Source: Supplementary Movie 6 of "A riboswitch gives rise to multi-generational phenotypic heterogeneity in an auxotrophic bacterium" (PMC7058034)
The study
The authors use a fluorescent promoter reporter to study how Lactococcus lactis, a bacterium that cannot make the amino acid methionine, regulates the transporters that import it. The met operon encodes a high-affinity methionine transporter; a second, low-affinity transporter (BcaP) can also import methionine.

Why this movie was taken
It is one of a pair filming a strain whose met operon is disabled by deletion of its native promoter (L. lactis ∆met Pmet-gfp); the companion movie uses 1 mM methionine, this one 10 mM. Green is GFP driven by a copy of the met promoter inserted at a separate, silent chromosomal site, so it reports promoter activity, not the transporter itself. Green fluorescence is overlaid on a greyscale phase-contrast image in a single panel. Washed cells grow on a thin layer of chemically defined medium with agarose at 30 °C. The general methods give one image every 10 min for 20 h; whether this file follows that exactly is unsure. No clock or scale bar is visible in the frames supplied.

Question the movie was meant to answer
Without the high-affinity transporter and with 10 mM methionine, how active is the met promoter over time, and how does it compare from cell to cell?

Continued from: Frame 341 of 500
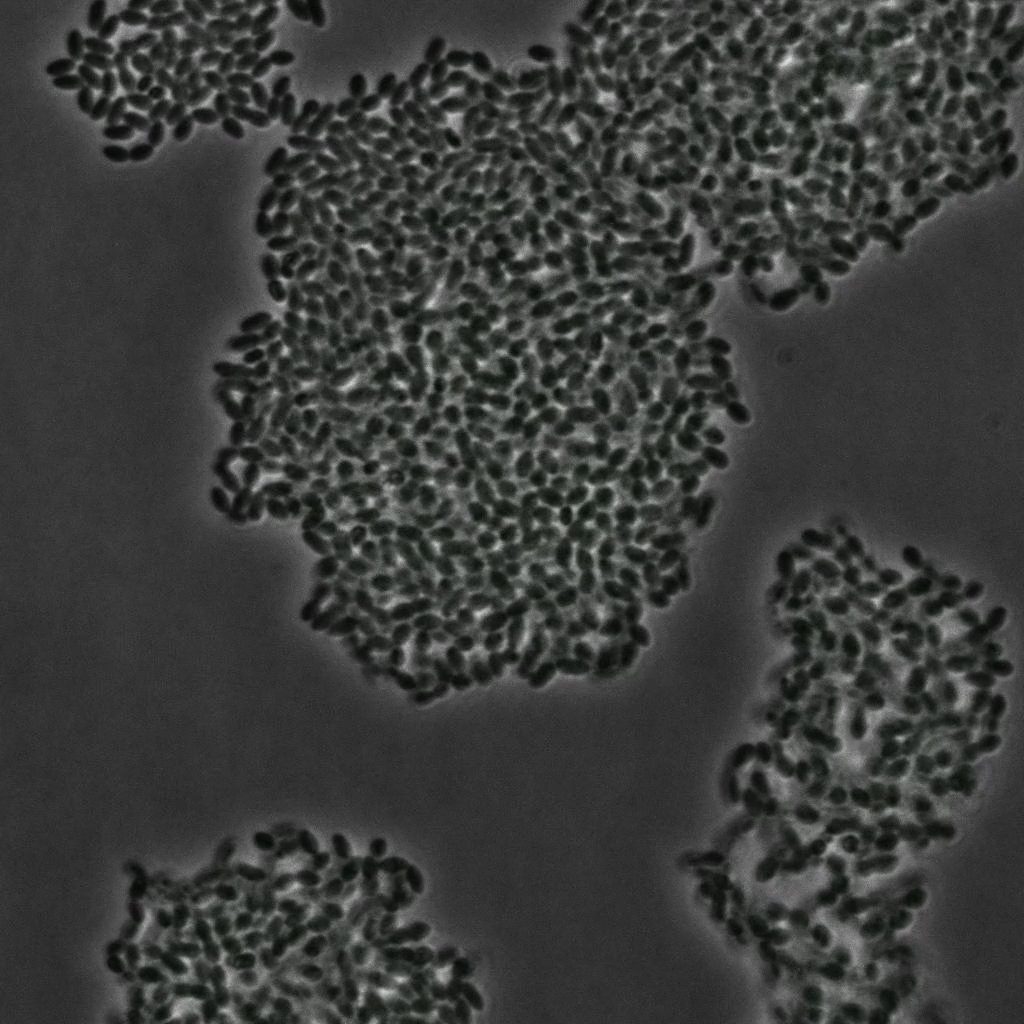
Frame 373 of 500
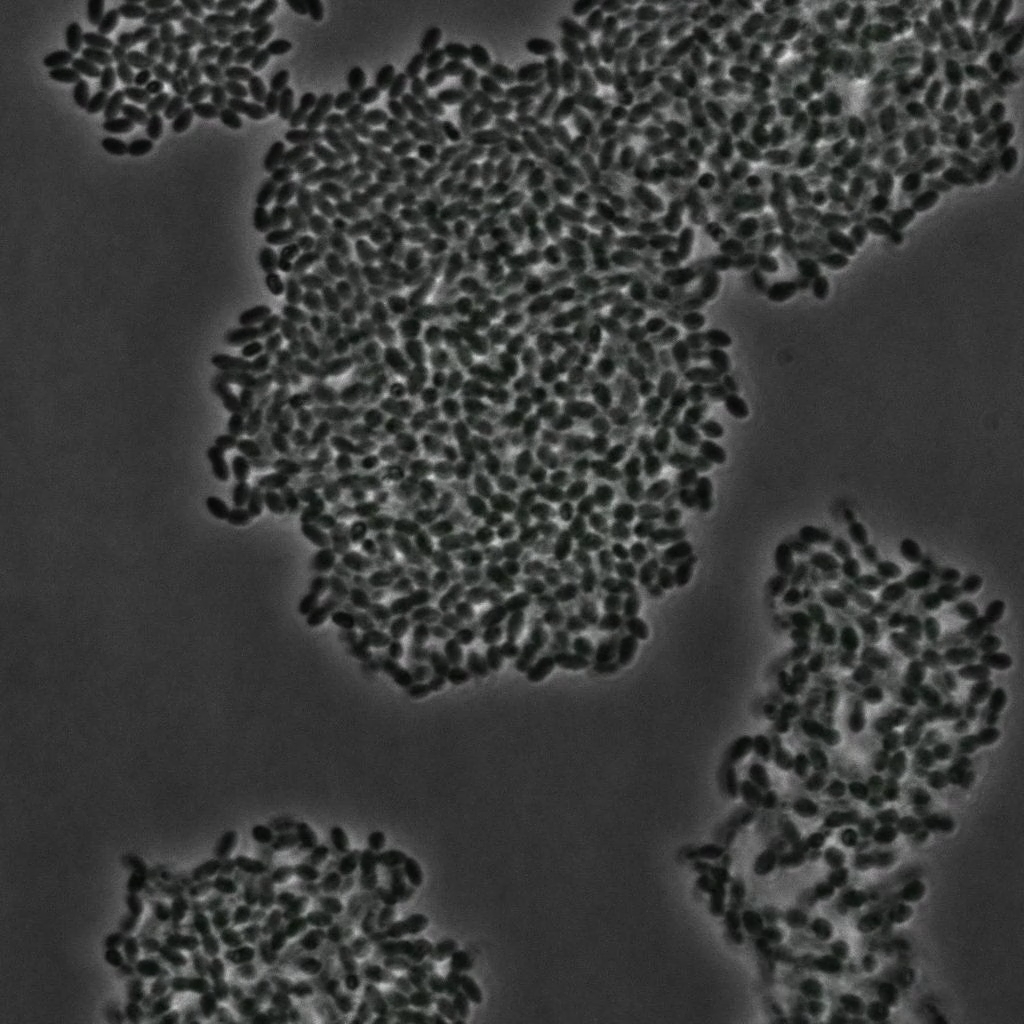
The families stay arrested, with no measurable expansion, while individual cells and chains still reorient. The looped chain at the central sheet's flank, which had drawn tighter, now opens outward late in the interval, and a slit just inside that flank widens. At the top of the family beside the sheet, a thin, blurred chain comes into focus and points outward. It may be the chain that faded from view earlier, which would favour tilting over lysis there.

A few more cells, mainly in the sheet's flank, now show a dark rim around a pale centre. One appears early in the interval and persists. They probably stand end-on or sit out of focus, but they could be damaged cells losing dense cytoplasm; scattered early death is now harder to dismiss, though most neighbours remain phase-dark.

GFP fades slightly further and is close to the limit of what the display resolves. No cell switches on, so the met promoter still shows no detectable late response.

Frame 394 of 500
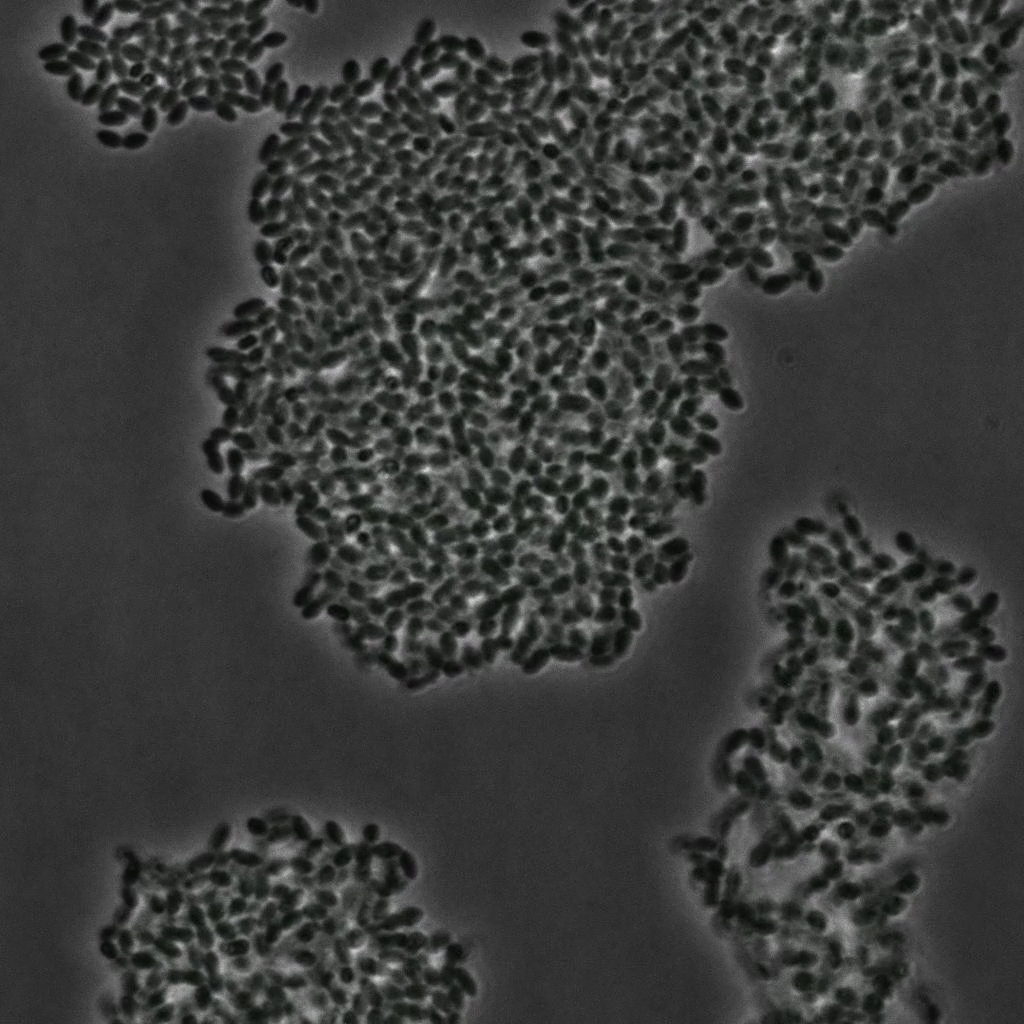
The families remain arrested: none expands measurably, and the small family still leaves its open border unused, consistent with a lasting limit such as acid or a nutrient other than methionine. The only clear movement is local. Where the central sheet meets the large upper family, a few cells at the contact realign early in the interval. The short hooked chain there straightens and the cell-free pocket behind it widens slightly. Without net growth, this fits chains relaxing or settling better than division. Both slits inside the sheet persist.

One of the pale-centred cells in the sheet's flank loses its ring and blends with its neighbours, while two nearby keep theirs. A return to an ordinary dark profile would favour tilting or focus over lysis for that cell; the persistent ones remain ambiguous. Damage is not spreading.

GFP stays faint without measurable change, and no cell switches on. The met promoter again shows no detectable late response, within the limits of what arrested cells can report.

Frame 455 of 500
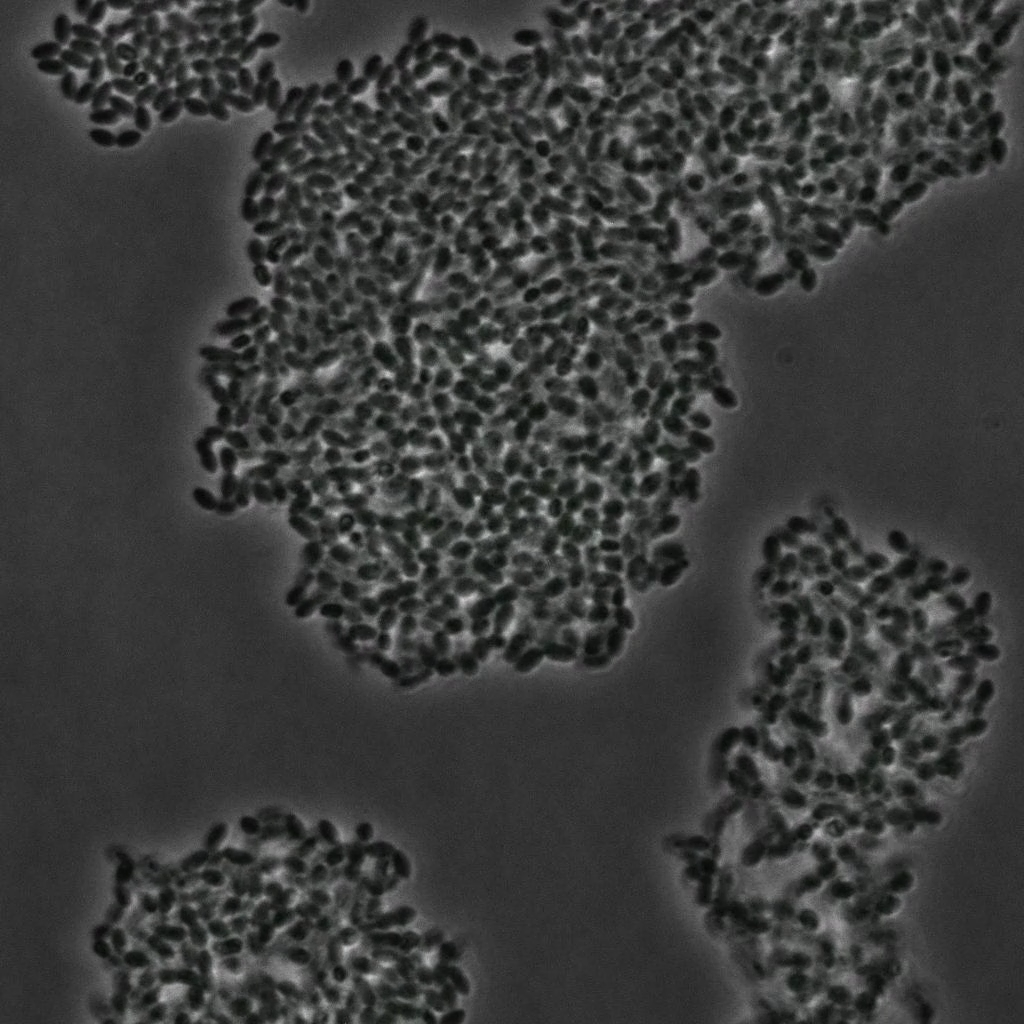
The families remain arrested: none expands measurably over this long interval, and the small family still leaves its open border unused. Cells inside the central sheet nevertheless part around a new bright gap in the later part of the interval; it persists and widens slightly. The older slits hold, so this again looks like local settling or tilting of packed cells without division.

Dark-rimmed, pale-centred cells now also appear in the small family and in the family beside the sheet, while two in the sheet's flank persist. Cells standing end-on or out of focus could look like this, but the wider scatter and persistence make slow, sporadic loss of dense cytoplasm in starved or acid-stressed cells more plausible. Most cells stay phase-dark, so the population is not undergoing mass lysis.

GFP loses roughly another sixth of its already faint signal, and no cell switches on. The met promoter shows no detectable late response, even in the families with altered cells, although arrested cells may be unable to report one.

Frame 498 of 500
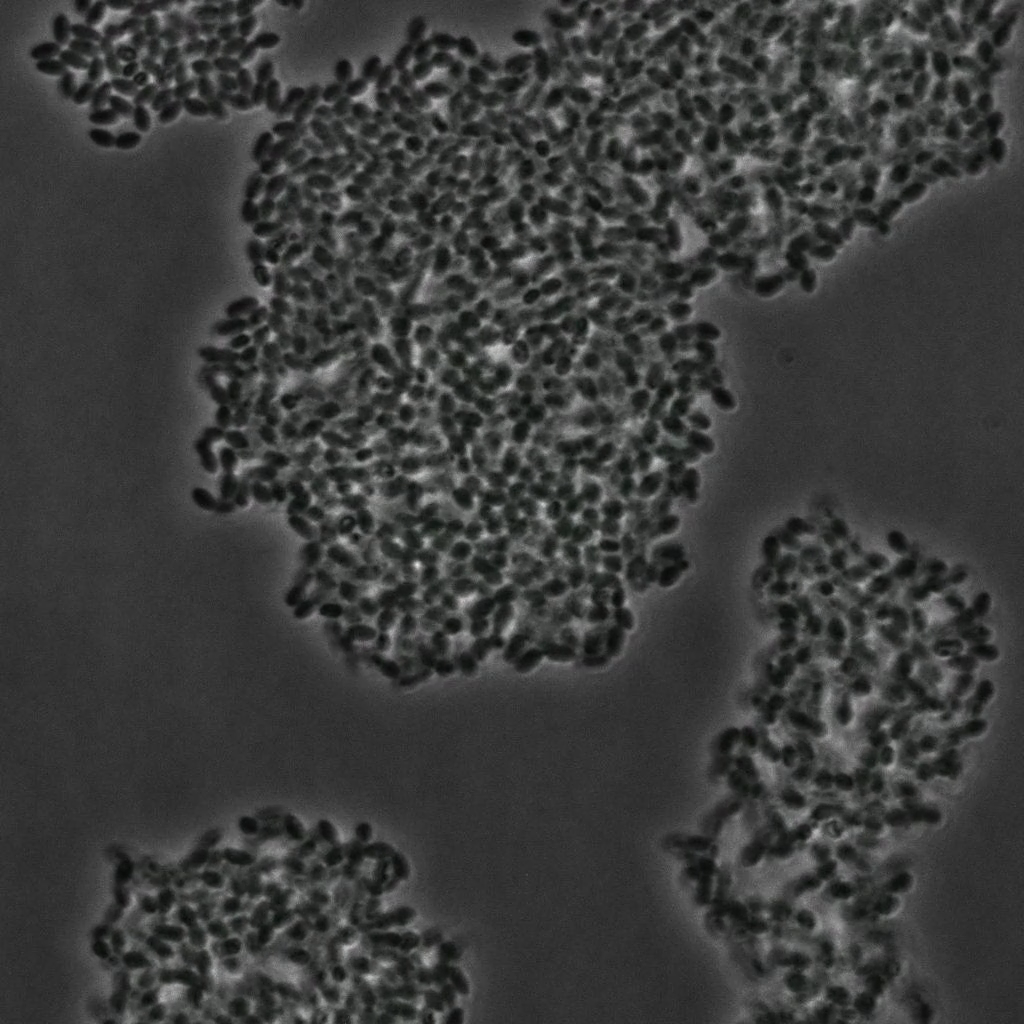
The families finish the movie arrested: none expands measurably, and the small family still leaves its open border unused. Slits inside the central sheet persist, and the one near its flank widens slightly as cells settle or tilt. About two-thirds of the way through the interval, a cell beside the sheet's newest gap takes on a dark rim and pale centre and keeps it. Similar cells persist in the small family and the family beside the sheet. Sporadic loss of dense cytoplasm is plausible, but end-on or defocused cells could look the same, and most cells remain phase-dark.

GFP is close to the limit of what the movie can show, with no cell switching on. Over the whole movie, inherited GFP was first diluted; total GFP then rose with cell number and briefly faster as growth slowed, before fading during arrest. No separate bright lineage emerged. This suggests that 10 mM methionine, probably entering through BcaP, kept the met promoter weak but not silent during growth. The late silence adds less, because fluorescence was being lost and arrested cells may make little GFP.

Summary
*Lactococcus lactis* must import methionine. In other work, a T-box riboswitch in the met leader RNA lets transcription proceed when methionyl-tRNA runs uncharged. Here the high-affinity transporter is disabled, leaving uptake to BcaP (PMC7375092). At frame 1, short chains carry unequal GFP, probably made before or during washing. After an early lag, families complete about one and a half doublings by frame 66 while GFP per cell falls more than twofold, mostly by dilution. In one chain, individual cells lose GFP abruptly (frames 26 and 59). From frame 66 total GFP rises with cell number, so expression is weak rather than absent. Growth slows from about frame 126; GFP per cell then rises about 15% in all families, peaking near frame 141, and falls from about frame 144 as growth stops. Expansion has nearly ended by frame 180, probably from acid or depletion of another nutrient. GFP keeps fading to frame 498, while cells mostly rearrange; a few bridge the small family to the central sheet by frame 312. The file holds 140 distinct images; at 10 min each, growth slowed at about 6 h and the movie spans about 23 h, which does not match 20 h exactly.

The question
At 10 mM the met promoter looks weak but not silent during growth. GFP per cell drops about sevenfold by frames 119–126, yet total GFP triples by frame 141, so cells keep making some, unless autofluorescence supplies the gain. In the companion 1 mM movie the same strain instead brightens more than twofold before growing much, and at similar field coverage its cells are about three times brighter, if the display scaling matches. Cells here differ: the spread in GFP is about a third of the mean at frame 1 and nearly half from frame 66 on, and it does not shrink as they fade. Values form a continuous range, with no separate bright class and no sustained bright lineage, which fits the authors' description of low, non-heterogeneous expression. Inherited GFP, overlap and local expression cannot be separated in the brighter groups. Late dimness is a poor guide to promoter activity.

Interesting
First, dark cells are not all promoter-off cells. At frame 1 a nearly dark cell sits between bright ones and barely grows. A bright cell in the same family loses all GFP between frames 55 and 59 while staying phase-dark. I am sure of the losses; membrane failure is the likeliest cause. A membrane-integrity dye and a second, constitutive reporter would test this.

Second, GFP rises as growth slows (frames 126–141), then is lost without growth. A similar rise and loss occurs in the wild-type 1 mM movie, so a growth-phase effect is likely. Slower dilution or slightly higher expression could raise GFP; acid quenching could lower it, since GFP in this species reports cytoplasmic pH (PMC8719527), as could bleaching. Earlier dimming may include some bleaching too. I am fairly sure of the pattern. Buffered medium, a pH-insensitive reporter and fewer exposures would separate the causes.

Third, growth stops beside open space, and pale-centred, dark-rimmed cells appear, one by about frame 219 and more across families by frame 498. This suggests a shared chemical limit and perhaps sporadic cytoplasmic loss. The arrest is clear; damage is uncertain, since end-on or defocused cells look similar. Buffering or nutrient replenishment would test the arrest; a membrane-integrity dye with focal stacks would test damage.

